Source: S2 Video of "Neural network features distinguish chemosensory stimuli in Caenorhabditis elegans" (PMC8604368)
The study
The authors hold young adult C. elegans in a microfluidic olfactory chip, deliver chemicals to the nose, record calcium activity of many head neurons, and ask whether activity measures or graph measures of neuron-to-neuron interactions carry information about the stimulus.

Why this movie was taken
It is the example recording for benzaldehyde, an odorant classed as an attractant (used at 10^-3 or 10^-6 % vol/vol; which one is not stated here). One worm of strain ZIM1048 (lite-1(ce314)X, msmIs4) expresses GCaMP in its neurons (grey, brighter when calcium rises). Single panel, Zeiss Airyscan; the study imaged at 1.09-1.62 volumes/s, and how each volume became a frame is not stated. The printed clock runs from 0.6 to 1259.4 s (about 21 min). M9 buffer flows except during seven benzaldehyde pulses of 30 s, 1 min or 3 min; a white square at top right marks when the stimulus is present. No scale bar is visible in the frames supplied; individual neurons are not identified.

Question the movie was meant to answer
Does the activity of head neurons change when benzaldehyde is switched on or off, in which cells, and how?

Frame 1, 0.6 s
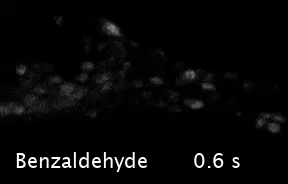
The head nervous system of a young adult worm is at rest in flowing buffer, with no stimulus square showing, so this is its baseline. GCaMP marks dozens of neurons as rounded signals: a crowded group, probably the ganglia around the nerve ring, and scattered cells toward both ends of the field. I would not assign nose or tail side from this frame alone.

In other work, benzaldehyde is sensed mainly by the AWC pair, whose cilia open at the nose tip. Odour lowers cGMP, closes the TAX-2/TAX-4 channels and lowers calcium; odour removal lets calcium rebound. AWC glutamate inhibits AIY and excites AIB, biasing the worm between forward runs and reversals. Other sensory neurons can join in depending on concentration. The lite-1 mutation removes a major response to the blue imaging light.

The seven pulses will therefore test for both ON and OFF responses, against spontaneous activity that continues even in restrained worms, including in motor command neurons.

At present a few cells stand out, notably one apart from the crowded group, while most are dim. GCaMP brightness also depends on expression and focal depth, so a bright cell is not necessarily an active one; only changes within the same cell will report calcium.

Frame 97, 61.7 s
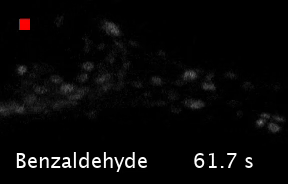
The head neurons get through their baseline minute without any clear calcium transient. The worm stays well held, so the same cells can be followed throughout. What does change is a settling: the bright cell standing apart from the crowded group loses over a third of its signal, mostly in the first half minute and then levelling off, and the brightest scattered cells lose less, about 10 to 20%. Several others, such as a lone bright cell at the far side of the crowded group, hold steady.

A steep early fall that levels off, and that differs so much between cells, looks less like steady GCaMP bleaching than like calcium settling after the imaging light came on, although some bleaching probably adds to it. It begins well before any stimulus mark, so it is not an odour response.

A square first appears between 59.1 and 61.6 s. It is at the opposite upper corner from the one described and does not match it in appearance, but its timing suggests the first benzaldehyde pulse has just begun.

No neuron has yet responded, which is uninformative: the odour has been marked for less than 3 s.

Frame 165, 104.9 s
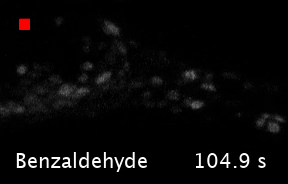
Benzaldehyde switches on a small set of neurons within about 5 s, and most of them adapt while it remains. The elongated neuron at the edge of the crowded group is first, jumping about threefold to its peak by 64 s. A neuron beside the brightest cell of that group rises with it, and a scattered-group cell goes from barely visible to one of the brightest by 66 to 69 s. The scattered cell has fallen close to its starting level by 104.9 s, the second has lost most of its rise, and the elongated neuron stays well above baseline. A cell in the small cluster beyond the scattered group behaves differently: it gains calcium slowly, over 10 to 15 s, and keeps it. Neighbours stay nearly steady, so a focus shift is unlikely.

The fast rise and slow decay suggest an ON response with adaptation, beside a slower sustained one. The polarity is opposite to AWC. In other work AWA neurons are activated by adding benzaldehyde (PMC4577979), so AWA, its partners, or interneurons released from AWC inhibition, such as AIY, are candidates; I cannot tell which. Spontaneous activity or a response to the flow switch would also fit a single trial.

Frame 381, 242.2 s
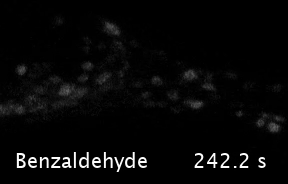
During the sustained odour, a set of head neurons fires together, without any stimulus change to trigger it. It starts between 102 and 110 s in two scattered neurons and the brightest crowded-group cell, and a faint crowded-group neuron and a small cell by the elongated neuron follow within about 5 to 10 s. The faint one reaches more than three times its starting level near 120 s and is off again by 145 s; the two scattered neurons about double, peak around 120 to 130 s and decay more slowly, until about 170 s. Most neighbours stay steady, which argues against a focus shift.

Such a joint transient probably reflects internal network dynamics; in other restrained worms, command neurons such as AVA switch on together during fictive reversals. A delayed odour effect remains possible.

The scattered ON cell is near baseline just as this event begins, then regains part of its calcium by about 155 s and declines again. Its decay is therefore not simple adaptation: network input probably modulates it. The distal cell stays high, so an odour signal persists for the whole pulse.

Odour ends between 239.6 and 242.2 s, making this a 3 min pulse. It is too early to judge an OFF response.

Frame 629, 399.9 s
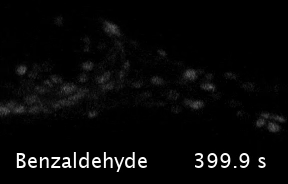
Benzaldehyde removal triggers a fast OFF response, and the head network then drifts into a longer-lasting state. The elongated neuron more than doubles its signal by 244.7 s, at most about 5 s after the odour leaves, and is back at baseline by about 257 s. A small cell right beside it, dim throughout the odour, brightens at the same moment and stays up for longer. The scattered ON cell and the distal sustained cell lose calcium within 5 to 10 s, so both probably depended on odour-driven input. The timing fits AWC rebound; in other work ASE and AWB neurons also respond to benzaldehyde removal (PMC4577979). A response to the flow switch remains possible.

A slower change follows. A cell at the margin of the crowded group gains calcium from about 265 s, another in the crowded group from about 270 s, and one between the two groups from about 285 s. The first and third are still on at 399.9 s; the second switches off near 393 s. Their late start, 25 to 45 s after removal, and their duration of two minutes or more suggest a persistent shift in network state, spontaneous or slowly set off by odour removal.

No second pulse is evident.

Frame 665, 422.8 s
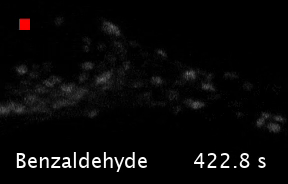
The second benzaldehyde pulse starts between 417.7 and 420.2 s, and the elongated neuron at the edge of the crowded group is already rising at 422.8 s, about 40% above its buffer level. It was also the first to respond in the first pulse, so a second rise within 5 s of onset favours an ON response over chance. The scattered ON cell and the neuron beside the brightest crowded-group cell have not clearly moved yet, so the elongated neuron, or whatever drives it, seems to lead.

The crowded-group cell that came on after the first pulse gives a useful warning. Having just switched off, it climbs again from about 407 s and peaks near 417.7 s while buffer is still flowing. That rise cannot be caused by this pulse, so it is probably spontaneous; its decline by 422.8 s, about halfway back, could be ordinary decay or odour inhibition.

The margin cell and the one between the groups have not switched off. It is too early to say whether odour resets that state.

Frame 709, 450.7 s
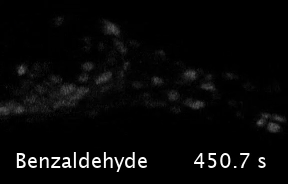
The same neurons gain calcium again within about 5 to 8 s of onset, strengthening the case for ON responses. The scattered-group cell goes from faint to the brightest cell in view by 427.8 s, then loses about three quarters of its rise while odour remains. The elongated neuron doubles by 425.4 s, drops back within 5 s, and then holds a raised level, so it is a clear ON responder with a brief peak and a plateau. The neuron beside the brightest crowded-group cell peaks at the same time and fades more slowly, and a neighbour rises a little later, from about 430 s, and fades by 450 s. Quick rise followed by decay in continued odour fits adaptation in odour-excited sensory neurons or their partners. The distal cell again rises slowly and stays up.

Three cells move the opposite way. The crowded-group neuron that had peaked just before the pulse is back at its low level by 430 s, the margin cell fades by about 440 s and the one between the groups more gradually. All three came on after the first pulse, which suggests odour suppresses that state.

Odour ends between 448.2 and 450.7 s, so this is a 30 s pulse; it is too early to see a rebound.

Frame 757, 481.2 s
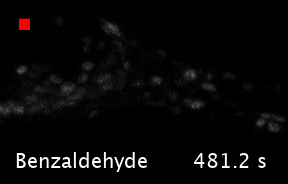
Benzaldehyde removal again triggers the OFF response, so it is repeatable. The elongated neuron doubles by 453.2 s, within 5 s of removal, holds through 455.8 s, then falls to baseline by about 464 s. The small cell beside it, dim in odour, rises with a slight delay, peaks at 455.8 s and fades over about 15 s, while nearby neurons stay nearly steady.

The timing fits known benzaldehyde OFF cells: AWC, and also ASE and AWB (PMC4577979). AWC calcium is described as falling in odour and rising within 10 s of removal before returning over tens of seconds (PMC3426523). The small cell matches that course better than the elongated neuron, which was raised during odour; the elongated one may be an AWC-excited partner such as AIB, or two overlapping cells. A flow-switch response remains possible.

The scattered ON cell loses its remaining signal within 5 s and dips slightly below its usual buffer level, and the neuron beside the brightest crowded-group cell dims over about 10 s. Both probably lose odour-driven excitation.

A third pulse begins between 478.7 and 481.2 s; no ON response is visible yet.

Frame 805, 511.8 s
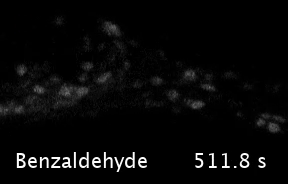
The third benzaldehyde pulse brings back the ON set in the same order. The elongated neuron doubles by 483.8 s, the neuron beside the brightest crowded-group cell by 486 s, and the scattered ON cell peaks at 488.8 s, then declines modestly. After only 30 s of buffer, the scattered cell's rise is a little over half of that in the second pulse, so its adaptation has probably not fully recovered. The two crowded-group neurons stay up throughout. Rises in several cells while their neighbours hold steady make chance or focus drift unlikely, though the flow switch itself could still be the trigger.

A later pair joins about 15 s into the pulse: the crowded-group neuron that fired in the joint transient of the first pulse more than doubles and peaks near 506.7 s, and the brightest crowded-group cell rises with it. No stimulus change triggers them, but for the first of them both transients so far have come during odour, which hints at slow network recruitment.

The margin cell fades again within about 10 s, supporting odour suppression; the one between the groups is too close to the noise to read.

Odour ends between 509.2 and 511.8 s, making this a 30 s pulse; it is too early to judge an OFF rebound.

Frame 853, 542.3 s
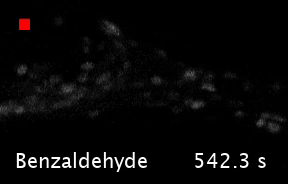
Odour removal again produces the OFF transient. The elongated neuron, already raised at 511.8 s, peaks at 514.3 s, within 5 s of benzaldehyde leaving, and is back at baseline by about 527 s. The small cell beside it rises at the same time and stays up until about 529 s. This is the third removal in a row to do so. It fits a rebound in AWC-like OFF cells or excitation of a partner such as AIB, although a flow-switch response remains possible.

Other neurons lose calcium as these rise. The scattered ON cell, the neuron beside the brightest crowded-group cell and the late crowded-group neuron are clear at 511.8 s but much dimmer by 516.8 s, while neighbours hold steady. The first two have dropped at every removal so far, so their activity probably depends on odour-driven input.

The margin cell returns more slowly, about doubling by 537 to 542 s. That supports relief from odour suppression, though it is weak. A fourth pulse begins between 539.7 and 542.3 s; no ON response is visible yet.

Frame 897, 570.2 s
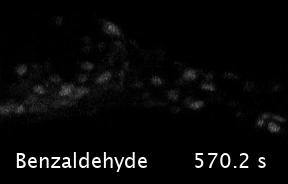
The fourth benzaldehyde pulse evokes the ON response again, in a recognisable sequence. The elongated neuron peaks first, by 544.8 s, and then settles to a lower raised level. The scattered-group neuron and the neuron beside the brightest crowded-group cell peak at 547.4 s. The scattered cell then loses about two thirds of its rise by 570.2 s, while the other eases down only modestly. These different time courses suggest transient, adapting and sustained branches of the odour response, though a flow-switch response is still possible. After 30 s of buffer the scattered cell's peak is again smaller than in the second pulse.

The margin cell fades within about 15 s, strengthening the case for odour suppression; the one between the groups dims too, near the noise.

The late crowded-group neuron emerges from about 562 s, with the brightest cell of that group rising too. It did the same 20 to 25 s into the third pulse, so slow recruitment by odour is becoming likelier than chance, although the second pulse did not evoke it. Odour ends between 567.7 and 570.2 s, another 30 s pulse; no OFF peak is evident yet.

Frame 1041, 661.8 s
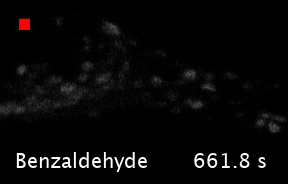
With benzaldehyde gone, the OFF response appears once more and the head network then drops to a low-activity state for over a minute. The elongated neuron doubles by 575.3 s, 5 to 8 s after removal, and is back at baseline by about 588 s. The small cell beside it rises too and stays up beyond 590 s. This is the fourth removal in a row with the same pair of signals, which makes chance a poor explanation.

The scattered ON cell is faint again by 577.8 s, and the neuron beside the brightest crowded-group cell and the late neuron dim over 5 to 20 s, while most neighbours barely change. Their calcium probably depends on odour-driven input.

The margin cell is clearer by about 600 s, but starts to fade after about 630 s with buffer still flowing. Odour removal may release it, yet its activity can also end by itself. The cell between the groups changes too little to judge.

A fifth pulse begins between 659.2 and 661.8 s. The scattered cell has not brightened, which is uninformative this close to onset.

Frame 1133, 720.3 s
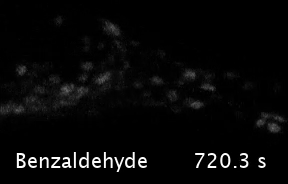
The ON response recovers with rest: after about 90 s of buffer, the scattered-group neuron rises more than it did in the two pulses that followed only 30 s gaps, though less than in the second pulse, which followed 3 min of buffer. It is among the brightest cells by 666 to 669 s, then declines to a modest signal by about 700 s while benzaldehyde is still present. Its steady neighbours argue against focus drift, so this probably reflects adaptation in the cell itself or in the sensory neurons driving it.

The elongated neuron peaks slightly earlier, by 664.3 s, falls back within 5 s and then creeps up to a raised plateau that lasts to the end of the pulse. The neuron beside the brightest crowded-group cell rises too, then weakens and fluctuates. The distal cell climbs slowly and stays up. The circuit may thus carry both an onset signal and a lasting record of odour presence.

Odour ends between 717.7 and 720.3 s, fitting a 1 min pulse. The plateau is still present, with no OFF peak yet.

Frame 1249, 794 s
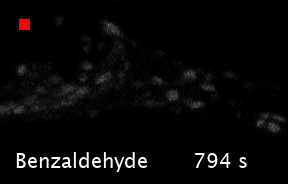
Benzaldehyde removal sets off the OFF response, and a sixth pulse, beginning between 778.8 and 781.3 s, recruits the ON set again. The elongated neuron rises from its plateau to nearly twice that level by 725.4 s, about 5 to 8 s after removal, and is back at baseline by about 738 s. The small cell beside it rises at the same time and stays up until at least 735 s. The scattered ON cell is faint by 725 s and the neuron beside the brightest crowded-group cell by about 735 s, so both again lose calcium with the odour.

In the new pulse the elongated neuron leads once more, brightening by 783.8 s, while the scattered cell is only weakly visible then and peaks at 788.9 s, among the brightest cells. Its neighbours stay nearly steady. This further repeat makes chance unlikely, though a flow-switch response remains possible.

By 794 s the scattered cell has already begun to decline, and the elongated neuron has settled to its raised plateau. The brightest crowded-group cell only fluctuates, so there is no good sign that odour inhibits it.

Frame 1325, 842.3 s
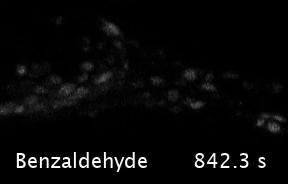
The sixth pulse again drives the odour pathway in an adapting and a sustained mode. The scattered-group ON cell is still clear at 801.6 s, then drops to a modest signal by 806 s with benzaldehyde present, while most neighbours change little. This repeats the decay in the 1 min fifth pulse, so the response fades before the odour ends, probably through sensory adaptation or feedback inhibition. The elongated neuron instead keeps its calcium raised, as does the distal cell.

Just as the scattered cell drops, another event begins: between about 806 and 819 s the late crowded-group neuron more than doubles, and the small cell that accompanied it in the first pulse roughly triples, with the brightest crowded-group cell rising slightly. No stimulus change triggers it. The late neuron has now fired in several pulses but not in buffer, so odour seems to make this network event more likely, at a variable delay.

Odour leaves between 839.8 and 842.3 s, making this another 1 min pulse. No OFF peak is present yet, and the cells thought to be suppressed by odour have not clearly returned.

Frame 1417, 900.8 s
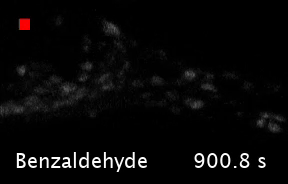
With the sixth benzaldehyde pulse over, the elongated neuron gives another brief OFF response: it nearly doubles from its plateau by 844.9 s, within 5 s of removal, becoming the brightest cell in view, and is back at baseline by about 860 s. The small cell beside it rises with it. The scattered ON cell falls to its buffer level in the same few seconds, and the neuron beside the brightest crowded-group cell dims by about 850 s, so both probably depend on continuing odour-driven input. AWC rebound or a partner it excites fits the OFF peak; a flow-switch response cannot be excluded.

A small neuron at the crowded group's upper edge about triples at 852.5 s and is faint again one sample later, while its neighbours hold steady. A small cell near the distal cluster also brightens then, for about 10 s. Neither does this reliably at other removals, so both are more likely spontaneous than OFF responses.

The network then stays quiet until the seventh pulse begins, between 898.3 and 900.8 s. The ON cell has not responded yet, which is uninformative this close to onset.

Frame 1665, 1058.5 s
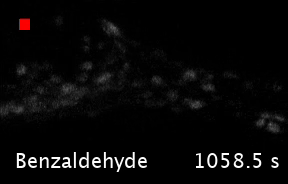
The seventh pulse again recruits the odour-linked neurons, and its length separates their early peak from what persists. The elongated neuron leads, rising by 903 s, and the scattered ON cell peaks at about 908 s, then loses most of its rise by 938 s. It stays modest but clearly above its starting level at 1058.5 s. Its neighbours change little, so adaptation, in the cell or its inputs, remains likely but incomplete: some odour-driven input probably continues. The elongated neuron dips after its brief peak and then, despite fluctuation, remains raised, and the distal cell climbs slowly and stays up, fitting a sustained odour signal. The small cell beside the elongated neuron moves the opposite way, losing calcium at onset and staying low, as an AWC-like cell should.

The late crowded-group neuron and its small partner fire together between about 966 and 985 s, 65 to 85 s into the pulse, with no stimulus change. The event lasts over many samples and resembles those in the first and sixth pulses, so it is a real network transient, seen so far only in odour but not tied to a fixed delay.

Benzaldehyde has been present for at least 157 s, making this a 3 min pulse; its OFF phase is still to come.

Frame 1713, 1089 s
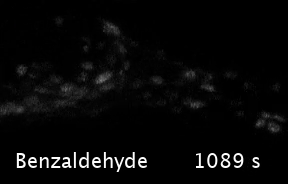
Removing benzaldehyde triggers the fast OFF response again, completing seven out of seven pulses, whether 30 s, 1 min or 3 min long. The odour ends between 1078.8 and 1081.4 s. By 1083.9 s, at most about 5 s later, the elongated neuron has more than doubled to become the brightest cell in view, and it is fading by 1089 s. The small cell beside it, low throughout the odour, rises too and holds. Neighbours change little, so a focus shift is unlikely. The peak is no higher than after the short pulses, whereas AWC rebound in other work grows with odour duration between 1 and 5 min (PMC3426523).

The OFF signal at the elongated site is shifted slightly, but in the same direction in all seven pulses, from its ON signal. Two overlapping cells, one ON and one OFF, are therefore more likely than one neuron responding to both phases. AWC, ASE, AWB or a partner such as AIB could give the OFF part.

The scattered ON cell moves oppositely, falling to baseline by 1083.9 to 1086 s. Its modest late activity therefore probably still depended on odour-driven input.

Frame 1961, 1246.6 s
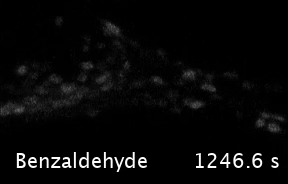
The OFF response ends quickly, and the head network moves through a slower post-odour phase before settling in buffer. The elongated neuron is back at baseline by about 1097 s and never regains its peak, so its OFF signal was brief, as after the shorter pulses.

Three other neurons gain calcium later, while most neighbours hold nearly steady: the margin cell and a crowded-group neuron by about 1114 s, and the cell between the groups from about 1125 s. These are the same three that came on, in a similar order and with a similar delay of about 25 to 50 s, after the first pulse. After the 30 s and 1 min pulses the margin cell returned only partly and the other two hardly at all. A 3 min exposure may therefore be needed to set up this state, although two cases cannot rule out a longer undisturbed buffer period or chance.

The crowded-group neuron switches off near 1175 s, and the other two fade by about 1221 s with no odour mark showing, so odour is not needed to end the state. Slow network dynamics, released or reset by odour removal, would fit.

The scattered ON cell shows no new rise, consistent with its dependence on odour.

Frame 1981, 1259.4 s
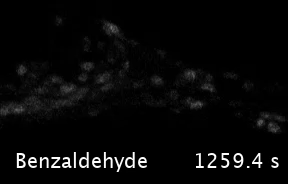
The head neurons end the recording in a quiet buffer state: over these last 13 s no cell shows a clear transient beyond the flicker between samples, and no stimulus mark shows. The scattered-group ON cell stays low, the elongated neuron shows no new peak, and the cells that came on late after odour remain faint.

Across seven pulses, this worm's answer is that benzaldehyde changes a small subset of neurons while most hold steady. Some rise within about 5 to 10 s of onset and adapt, others stay raised, a small cell beside the elongated neuron is lowered, and the elongated site peaks within about 8 s after every removal. The scattered ON cell never leaves its low level in settled buffer, so spontaneous firing is a poor explanation for its odour-locked rises. Another network event occurs only in odour but at variable delays, and a slow state follows the two long pulses.

AWC or other benzaldehyde OFF cells could explain the OFF peak and AWA an ON response, but without cell identities or a buffer-to-buffer switch control, the cells remain unnamed and a flow contribution possible.

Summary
In other work, AWC neurons lose calcium in benzaldehyde and rebound on removal; AWA responds to its addition, and ASE and AWB also to its removal (PMC4577979). Here most head neurons stayed fairly steady across seven pulses, apart from early settling in a few bright cells. A small subset followed the odour every time. The elongated site at the edge of the crowded group rose first, within about 5 s of onset, then the neuron beside the brightest crowded-group cell and a scattered-group cell (peaks at 66, 428, 489, 547, 669, 789 and 908 s). The scattered cell adapted in continued odour; the elongated site and a cell in the distal cluster stayed raised. After every removal the elongated site peaked briefly (245, 453, 514, 575, 725, 845 and 1084 s), and a small cell beside it, dim in odour, rose and faded more slowly. A late crowded-group neuron fired in five pulses (near 120, 507, 570, 811 and 977 s) and never in buffer. Three cells turned on strongly together, for a minute or more, only after the two 3 min pulses.

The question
Yes: head-neuron activity changes at both onset and removal, in all seven pulses. The scattered ON cell is faint at 0.6, 422.8 and 1259.4 s, peaks at 428 s, and never leaves its low level in settled buffer. The OFF peak came within about 8 s of every removal. Odour also lowered the small cell beside the elongated site and, less reliably, the margin cell. Cell identities remain unknown. No buffer-to-buffer switch is shown, and in a similar preparation such switches evoked weaker responses of the same kind (PMC13661047), so flow may contribute. The stimulus mark differs from its description.

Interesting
1. The scattered ON cell's rise grows with rest: after 30 s of buffer it is about 60% of that after 180 s, and after 90 s about 75%. Adaptation may recover over one to several minutes. Fairly sure of the trend, not the mechanism, since gap and pulse order are mixed in one worm. Test: randomise gap lengths while imaging this cell and the sensory neurons together, with synaptic release blocked in *unc-13* mutants.

2. The elongated site has an ON and an OFF signal whose centres differ slightly, in the same direction in all seven pulses. Two thin signals in the arc beside the crowded group also split, one following onset and one removal. An ON cell and an OFF cell probably overlap, but one neuron with two phases is not excluded. Test: identify cells with NeuroPAL and image nuclear GCaMP at higher axial resolution, with buffer-to-buffer controls.

3. Three neurons become strongly active 25 to 50 s after the 3 min pulses, but hardly as a group after 30 s or 1 min pulses. Long exposure may reset a slow network state linked to behaviour, such as forward runs or reversals. Low confidence, with two cases and both followed by long buffer. Test: vary pulse length with fixed buffer afterwards, compare with no-odour recordings, and image command neurons alongside.

